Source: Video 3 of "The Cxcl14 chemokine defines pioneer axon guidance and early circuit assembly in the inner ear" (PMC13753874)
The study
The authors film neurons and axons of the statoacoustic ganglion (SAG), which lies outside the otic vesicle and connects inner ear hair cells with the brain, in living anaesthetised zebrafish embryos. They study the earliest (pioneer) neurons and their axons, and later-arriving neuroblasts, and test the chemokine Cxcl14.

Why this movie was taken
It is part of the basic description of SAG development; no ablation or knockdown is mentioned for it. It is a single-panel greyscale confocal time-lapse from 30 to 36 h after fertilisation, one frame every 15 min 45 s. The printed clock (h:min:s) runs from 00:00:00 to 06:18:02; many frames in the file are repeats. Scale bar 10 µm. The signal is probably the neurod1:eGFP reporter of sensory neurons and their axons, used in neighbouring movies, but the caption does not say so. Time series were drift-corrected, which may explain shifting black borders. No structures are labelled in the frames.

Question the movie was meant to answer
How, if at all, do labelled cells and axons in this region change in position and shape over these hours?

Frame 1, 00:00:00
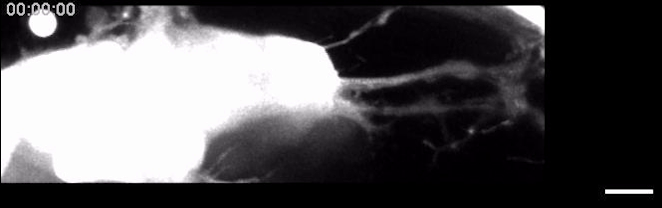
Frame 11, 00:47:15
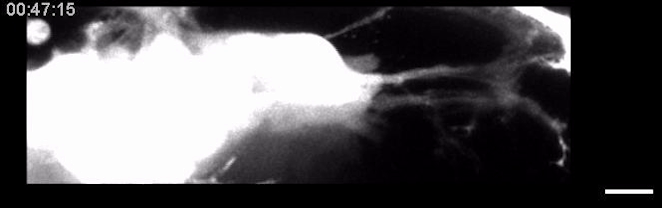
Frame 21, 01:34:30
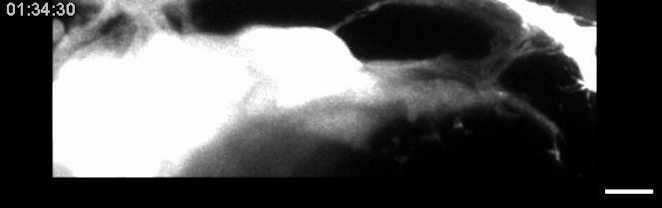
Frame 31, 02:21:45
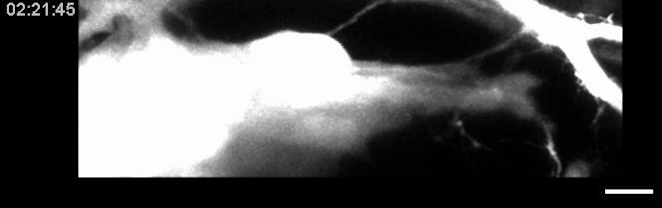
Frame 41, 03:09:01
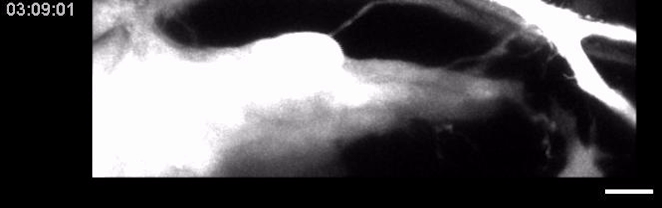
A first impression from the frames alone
The axon route fills in a short burst rather than as a steady stream. Seen: the tracts are still separate at 01:03, when a pointed dim wedge stands on the lower flank. At 01:18 discrete dim patches lie on the lower tract, and by 01:34 a dim band spans most of the route. The front then gains only several micrometres by 02:21 and stalls. If the wedge and the farthest patch were the same cell, it would have moved roughly 12 µm in one 16-min interval, about 45 µm/h, within the peak neuroblast speed cited in the notes. Inference: a cohort may be released together, for example when a chemokine signal or a permissive axon surface appears. That link to Cxcl14 is a guess.

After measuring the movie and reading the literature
Ear nerve path fills fast, then levels off
In one zebrafish embryo, faint tissue, probably young nerve cells, covered the path laid by the first inner-ear axons in little more than an hour and then stopped spreading, a pattern that cells arriving one by one at random would also give, so a coordinated release is not shown.

What could not be tested comes first. There are no nuclear labels, so nobody can count cells entering; no stage-matched cxcl14 or axon-cut movie exists here; and depth is lost in the projections. The figure holding the authors' kymograph was unavailable.

The posterior lobe of the statoacoustic ganglion forms as young neuroblasts settle along axons of earlier pioneer neurons. The first reader saw the route fill suddenly and suggested that a cohort is released together.

The observation holds in this one embryo. Over 25 real time points, the dimly filled area was about 50 µm² until 47 min, then 174 µm² at 79 min and 273 µm² at 126 min, with a flat plateau of 291 ± 11 µm² from 142 min. The faint edge advanced about 25 µm and stopped. The dark background did not change during the burst, and landmarks moved under 2 µm in the key step. Fine-branch sharpness did fall, so some blur or tissue shift is possible.

The burst belongs to faint tissue only. At higher brightness levels just 43-68% of the rise is complete by 126 min and growth continues for hours.

The cause is not supported. In a toy model of five cells, random independent entry gives a largest step of 24-62% of the total; 38% was observed. Perfectly regular entry gives less (20-29%) and a cohort more (53-96%). So the reader was right that filling is not metronomic, at the main threshold, but chance arrival is enough. The result depends on threshold (29-57%) and on an assumed cell number and speed.

Route of entry is also open. The far patch is isolated below the lower tract. In Video 2, the one independent wild-type embryo, a dim cell already lies beneath the far route and the mass draws back toward the ganglion over six hours. Lineage work places posterior cells' origin in posteromedial epithelium.

Video 6 looks like a second example but matches this recording in 20 of 20 overlapping frames, rotated by 10 degrees. The two captions put the same moment at 26 and 31.3 hpf; the text's 24 hpf start favours the younger.

The paper reports the crawling and plots it; pulsed neuroblast movement up to 61.2 µm/h was published in 2023. What remains is a numerical time course for one embryo. Nuclear counts at 1-2 min in several embryos would decide.

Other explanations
(1) Cells joining from the side or beyond, not running out from the ganglion: about 20%. For: an oval isolated below the lower tract at 79 min; in Video 2 a dim cell lies under the far route from time 0 and the mass's far edge draws back from about 405 to 335 px (about 15 µm) in 6 h while the gap fills; PMC5243114 derives posterior SAG cells from posteromedial epithelium. Against: in Video 3 brightness is graded from the ganglion outwards. (2) Tissue drifting into the imaged volume, or blur: about 10%. For: large crop shifts at 63-94 min (+13 px x, -8 px y), falling fine-branch sharpness, new structures at the edges. Against: landmark shifts in the key step 8 px or less, dorsal axon stays sharp, cell-sized patches. Not tested in z. (3) Coordinated cohort: about 8%. For: level-40 step of 57%. Against: a five-cell cohort released within 10 min gives 53-96% in the toy model, above the observed 29-39% at the other four levels; 0 of 1 other embryo. (4) A Cxcl14 trigger: about 1%; untested. Thickening axon bundles: about 1%.

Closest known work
Nearest: PMC13753874 (source; passages opened): same movie, same filling, with a kymograph; left over is only the numerical time course and its dependence on threshold. PMC10651105 (Bañón & Alsina 2023; passages opened): neuroblasts alternate steady moments with pulses, maximum 61.2 µm/h, speed up before stopping and coalescing, migrate in streams, collectively or not; pioneer ablation abolishes the posterior lobe at 34 hpf. Differs: tracked cells coalesce anteriorly, posterior route not timed. PMC5243114 (Dyballa 2017; passages opened): posterior SAG cells from posteromedial epithelium. PMC13228537 (preprint) could not be opened.

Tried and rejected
Gain change: rejected (dark lumen constant over the burst). Registration jump: under 2 µm in the key step. Video 6 as a replicate: rejected, same recording; an unrotated match had failed. Strictly regular entry: disfavoured at the main threshold by the toy model; my first report called it equivalent and that was too strong. A first Video 2 front measure was contaminated by axons and a bright bundle; the replacement still includes some axon, so its edge is rough. One cell moving from wedge to oval: not testable at 15.75 min sampling.

